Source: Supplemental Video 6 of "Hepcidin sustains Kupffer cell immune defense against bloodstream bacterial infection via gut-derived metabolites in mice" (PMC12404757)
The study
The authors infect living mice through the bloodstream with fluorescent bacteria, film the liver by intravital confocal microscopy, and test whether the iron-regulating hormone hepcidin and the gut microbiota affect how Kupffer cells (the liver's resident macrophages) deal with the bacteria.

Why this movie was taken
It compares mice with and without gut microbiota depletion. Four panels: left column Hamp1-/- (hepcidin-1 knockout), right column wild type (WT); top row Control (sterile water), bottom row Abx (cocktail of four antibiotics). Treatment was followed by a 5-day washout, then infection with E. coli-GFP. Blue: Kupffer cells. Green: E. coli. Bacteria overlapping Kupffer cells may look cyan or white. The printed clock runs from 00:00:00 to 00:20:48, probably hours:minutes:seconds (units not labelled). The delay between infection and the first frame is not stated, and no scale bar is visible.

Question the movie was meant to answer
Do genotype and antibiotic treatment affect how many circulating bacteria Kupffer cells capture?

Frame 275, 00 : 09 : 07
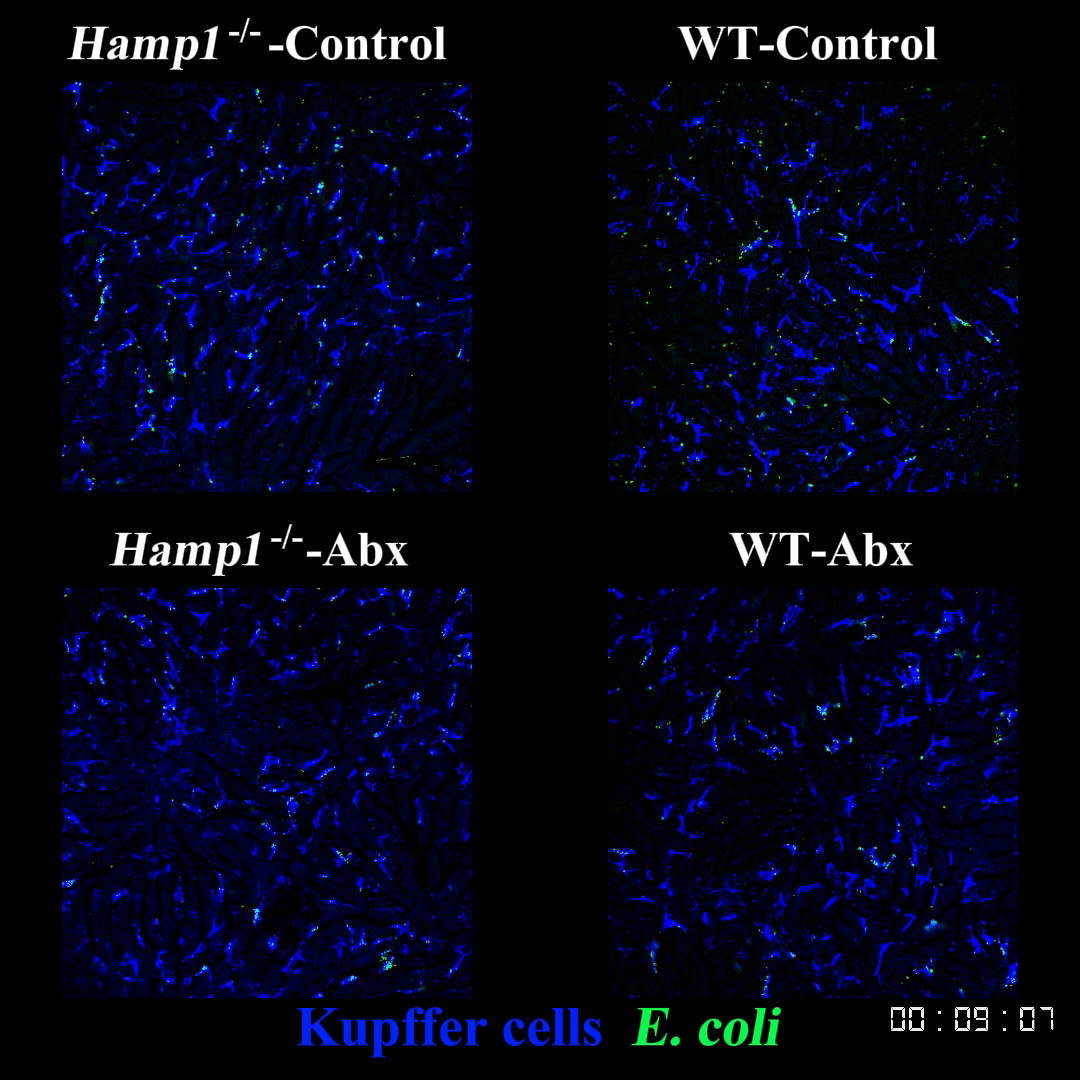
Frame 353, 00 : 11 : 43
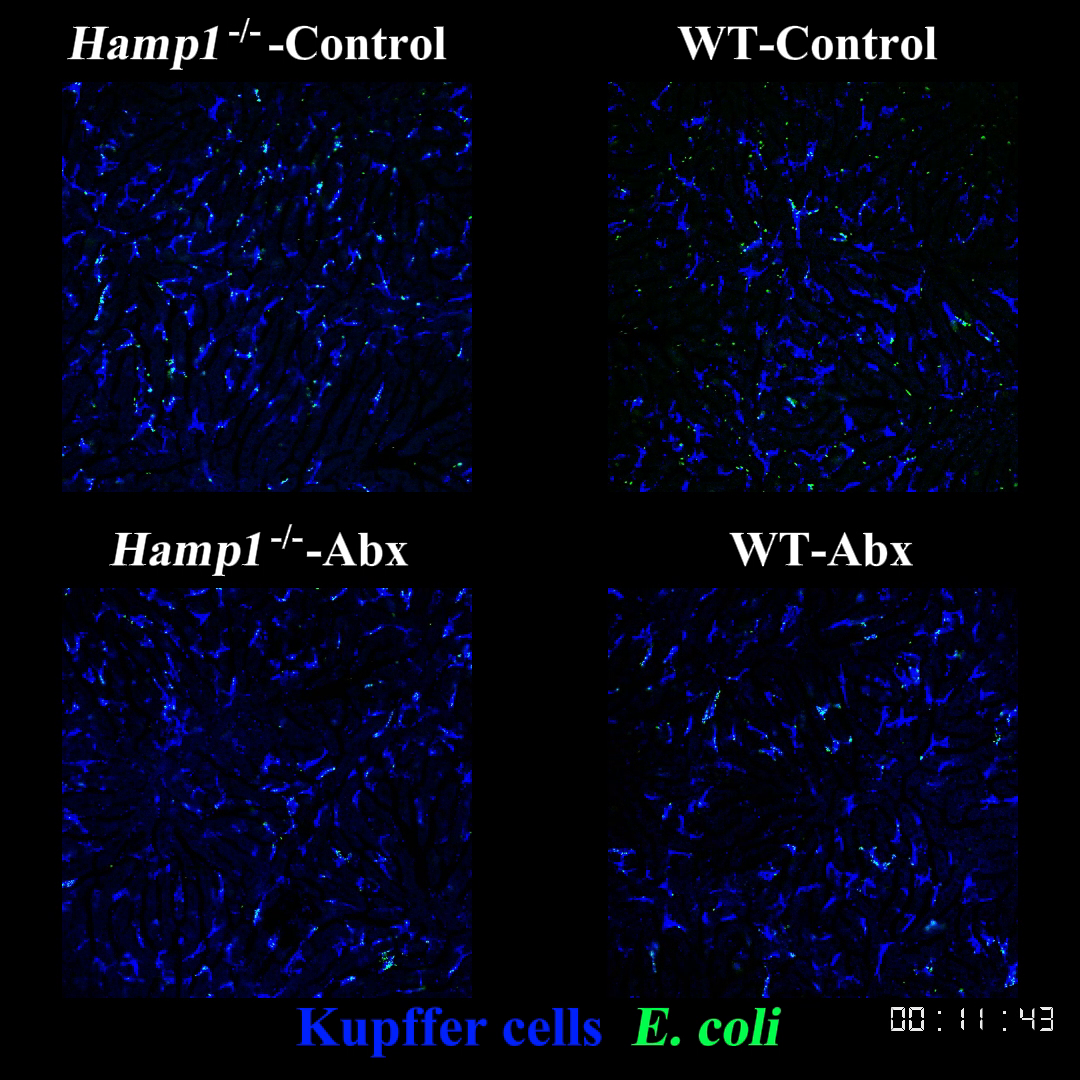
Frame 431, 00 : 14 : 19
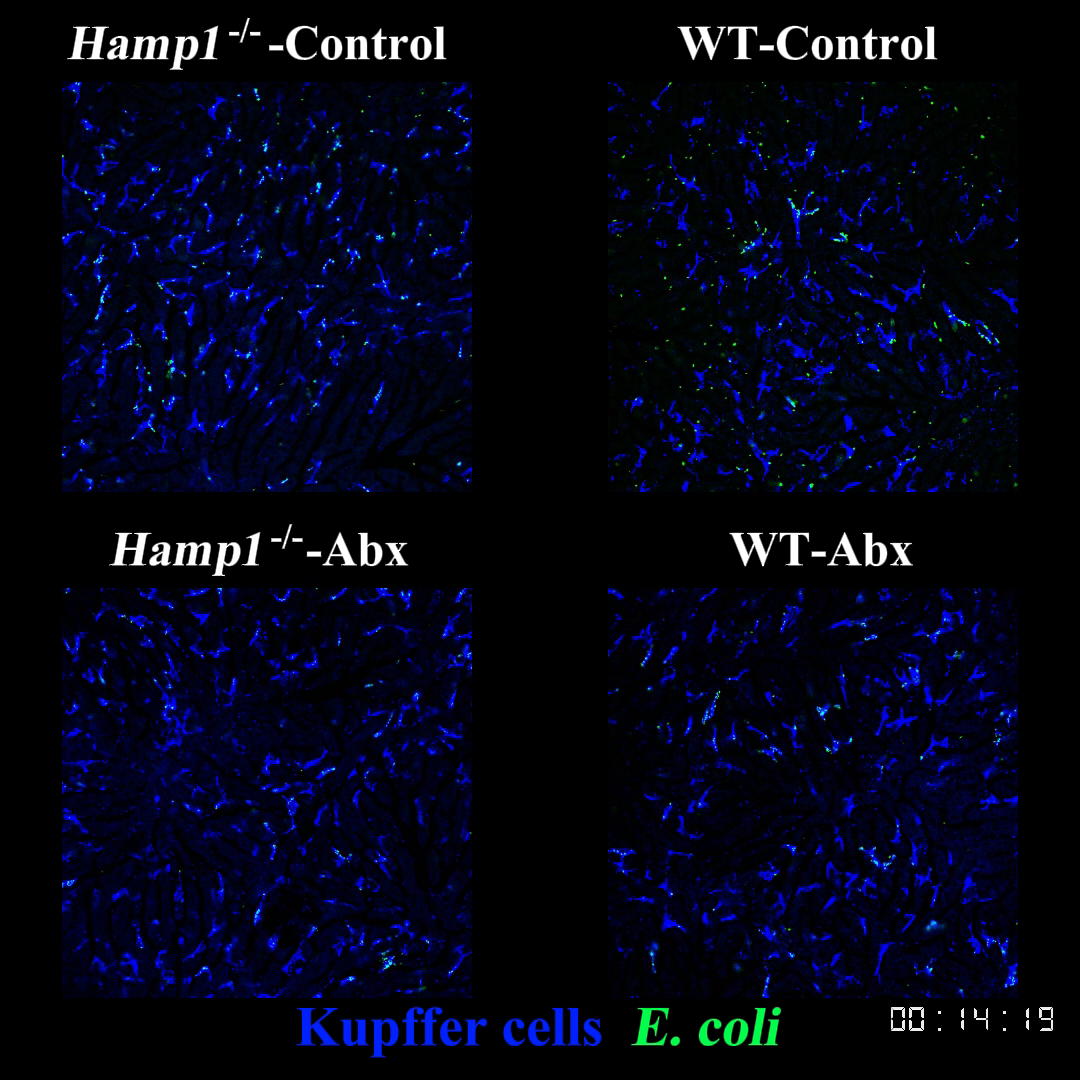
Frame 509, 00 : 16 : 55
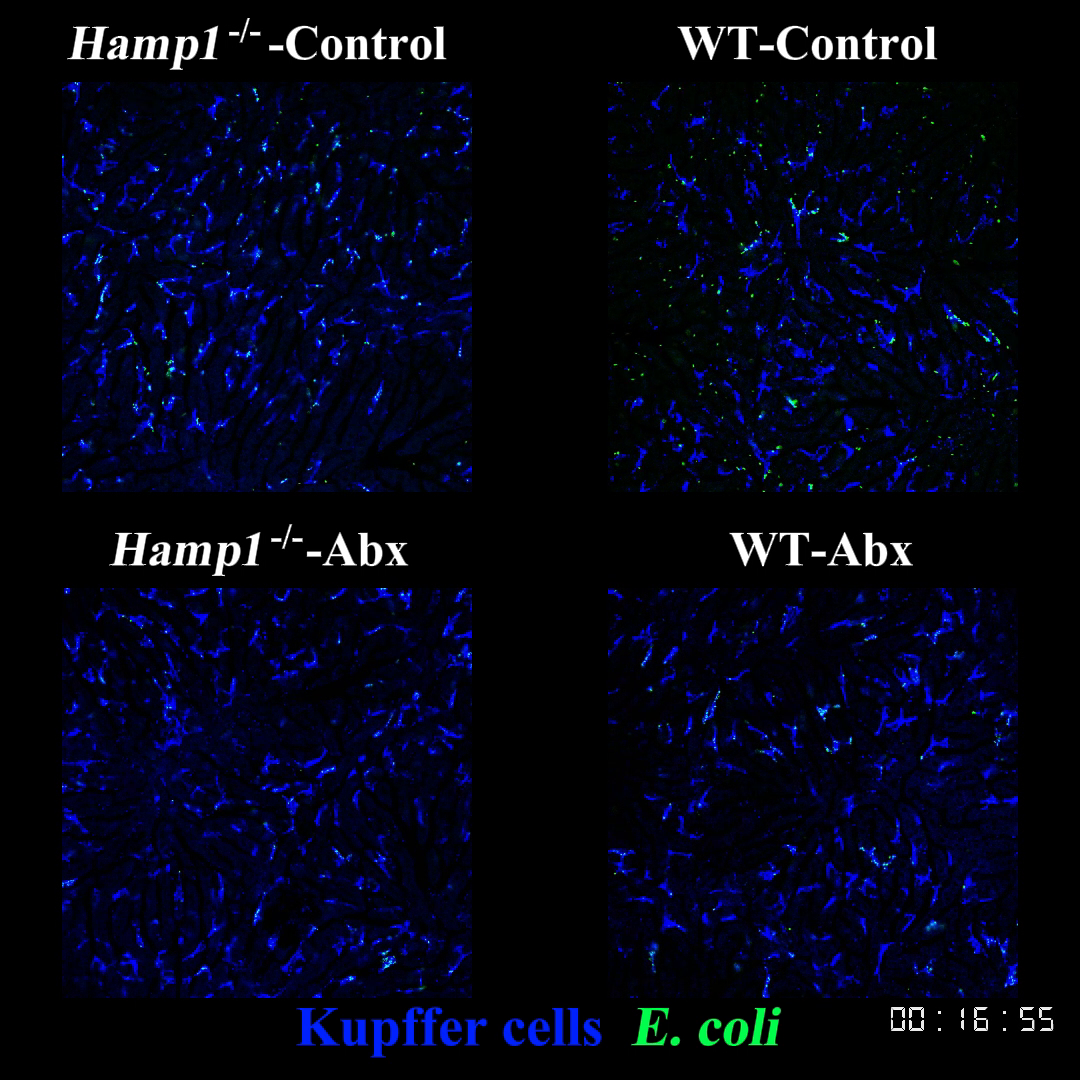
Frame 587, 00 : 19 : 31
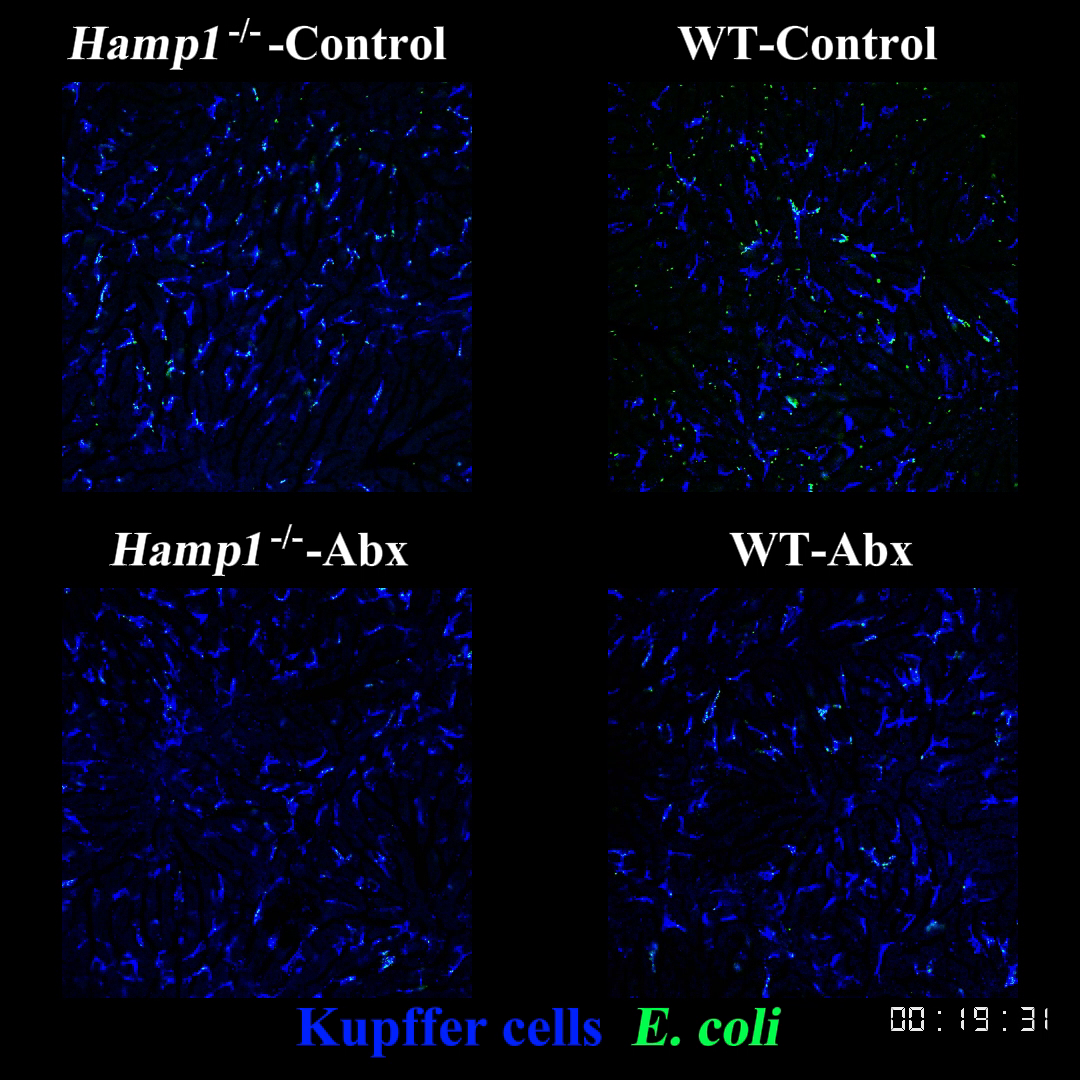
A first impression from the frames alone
WT Kupffer cells lose and replace bound bacteria while Hamp1-/--Control cells keep theirs. Frames: in WT-Control, spots on Kupffer cells vanish abruptly and singly while others arrive. The central cell drops by about a quarter by about 18:15 and recovers by 19:31, and different cells rise and fall out of step. Over the same minutes Hamp1-/--Control cells retain nearly all spots. Established: Kupffer capture is usually described as firm adhesion followed by uptake. Inference: part of the WT load may be reversible tethering, with release from crowded or high-shear sites. Because the controls differ in retention, capture rate and net load could be affected separately.

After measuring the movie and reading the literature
Liver macrophages often lose freshly caught bacteria
In several live-imaged mouse livers, E. coli that had sat still on a Kupffer cell for at least a minute often vanished between two frames 8.5 seconds apart, and across the paper's movies this loss did not follow hepcidin genotype in any consistent direction; whether the bacteria detached, burst or moved out of focus was not tested.

What is missing comes first: one plane every 8.5 s, one field per condition, no surface-versus-inside label and no flow measurement. Bacteria are seen to vanish; why they vanish is untested.

Kupffer cells line the liver sinusoids and catch bacteria from blood. The first reader saw bacteria leave them in the wild-type control panel but not in the hepcidin-knockout control. I tracked every green spot and counted bacteria static on a Kupffer cell for at least a minute, near full brightness, then abruptly gone. In WT-Control this happened 83 times in 677 bound-minutes (0.123 per minute), against 21 in 1735, 11 in 1272 and 14 in 1543 in the other panels. The panel does not drift, losses are single, and threshold changes or shuffled data do not produce the result. The central cell's 28% dip is a weak example, since its spot count barely changes.

The genotype reading is not supported as a rule. Of six comparisons, wild type loses more in three (this one, two in video 7), knockout in two (videos 1 and 2, perhaps one animal), and one is equal. The knockout control here began at 0.186 per minute, near the wild type's 0.244, and became stable as its transient, presumably circulating, bacteria disappeared; in the wild-type field they persisted. Loss and transient density correlate. Against this, the panels still differ at matched holding time (12/232 against 47/162), and video 7 breaks the load rule. I put phase, load or field above genotype at about 70%.

What remains is that holding time matters. In four of four panels tested, loss drops between bacteria held one to two minutes and two to four; in three it keeps falling, while the video 8 knockout control levels off near 0.1 per minute. Loss is lower on Kupffer cells than off them in ten of ten stained panels. A loose attachment that firms, or a mixture of loose and firm binders, would do this. Release is my inference; lysis or a small focal move would look alike. Passing bacteria are nearer at loss in six of ten panels, which may be knock-off or the released bacterium itself.

The paper plots bacteria per cell (Fig. 3B; methods), and I found no dwell time in it. The nearest study I opened counts immobilised Klebsiella; a review describes later escape by other routes. Early loose binding is an ordinary kind of process; only its rates here seem unreported. Dwell times per replicate mouse with fast z-stacks and an outside-only antibody would decide.

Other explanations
Sudden lysis with loss of GFP: also abrupt, not excluded at 8.5 s; about 15-20%. | Movement out of plane or along the cell: no drift, stable sharpness, single losses speak against field motion, but a few micrometres in z by one bacterium cannot be excluded in one plane; about 15%. | Bleaching or gradual killing: slow fading dominates Hamp1-/--Abx (pixels above 120 fall from 463 to 89) and most Hamp1-/--Control endings (8% abrupt vs 35% in WT-Control); below 5% for abrupt losses. | Tracking artefact: shuffled null 0; below 5%. | Knock-off by passing bacteria: a transient spot is nearby more often at loss than before in 6 of 10 panels (Hamp1-/--Control 0.10 vs 0.04; WT-Control 0.35 vs 0.22; WT-Abx 0.21 vs 0.01; video 7 K->K 0.31 vs 0.03, K->W 0.29 vs 0.10, W->W 0.26 vs 0.10), not in 4 (Hamp1-/--Abx 0.09 vs 0.27; video 2 0.33 vs 0.34 and 0.16 vs 0.18; video 7 W->K 0.12 vs 0.12); the released bacterium itself would give the same excess, so this is unresolved. | A genotype effect on retention (WT looser): 3 of 6 comparisons for, 2 against, 1 equal, and video 8 Hamp1-/- control loses 0.142 vs WT-Control 0.125 at the same threshold, though video 8 is a smaller, upsampled file; about 15-20%.

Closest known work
Nearest opened: PMC9342791 (passages): Klebsiella in mouse liver; bacteria that do not move between frames 2 s apart over 3-5 min are counted as immobilised, some on vessel wall off KCs. Same: intravital static bacteria on KCs. Differs: no release or dwell time in the passages found. PMC12705745 (passages): bacteria 'rapidly tethered' to KCs through CRP/complement; immobilised counts, no detachment found. PMC13722319 (review, passages): S. aureus released after KC death, Listeria escaping by perforating KCs; bacteria return to blood, by intracellular routes. PMC12404757 (source, opened): same recordings, counts only. What is left as new: loss rates of static KC-associated E. coli over minutes and their decline with time held. Searches 23, 24, 28, 29, 34, 35, 38 covered only titles/abstracts of open papers.

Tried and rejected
Genotype as a consistent cause (3 for, 2 against, 1 equal). Drift, chance re-detection, detection threshold. Pure circulating-load rule (video 7 exceptions, age-matched gap). Knock-off as a general cause (6 of 10 panels, unresolved). Central-cell dip as departure of a quarter of its bacteria. Loss falling with clock time everywhere: video 8 Hamp1-/- control does not fall (0.106, 0.142, 0.116, 0.182) and video 7 WT->WT rises first (0.100, 0.161, 0.099, 0.068). My earlier wording 'falls with age in every panel to none' was too wide and is withdrawn. Misplaced early ROIs are not used.

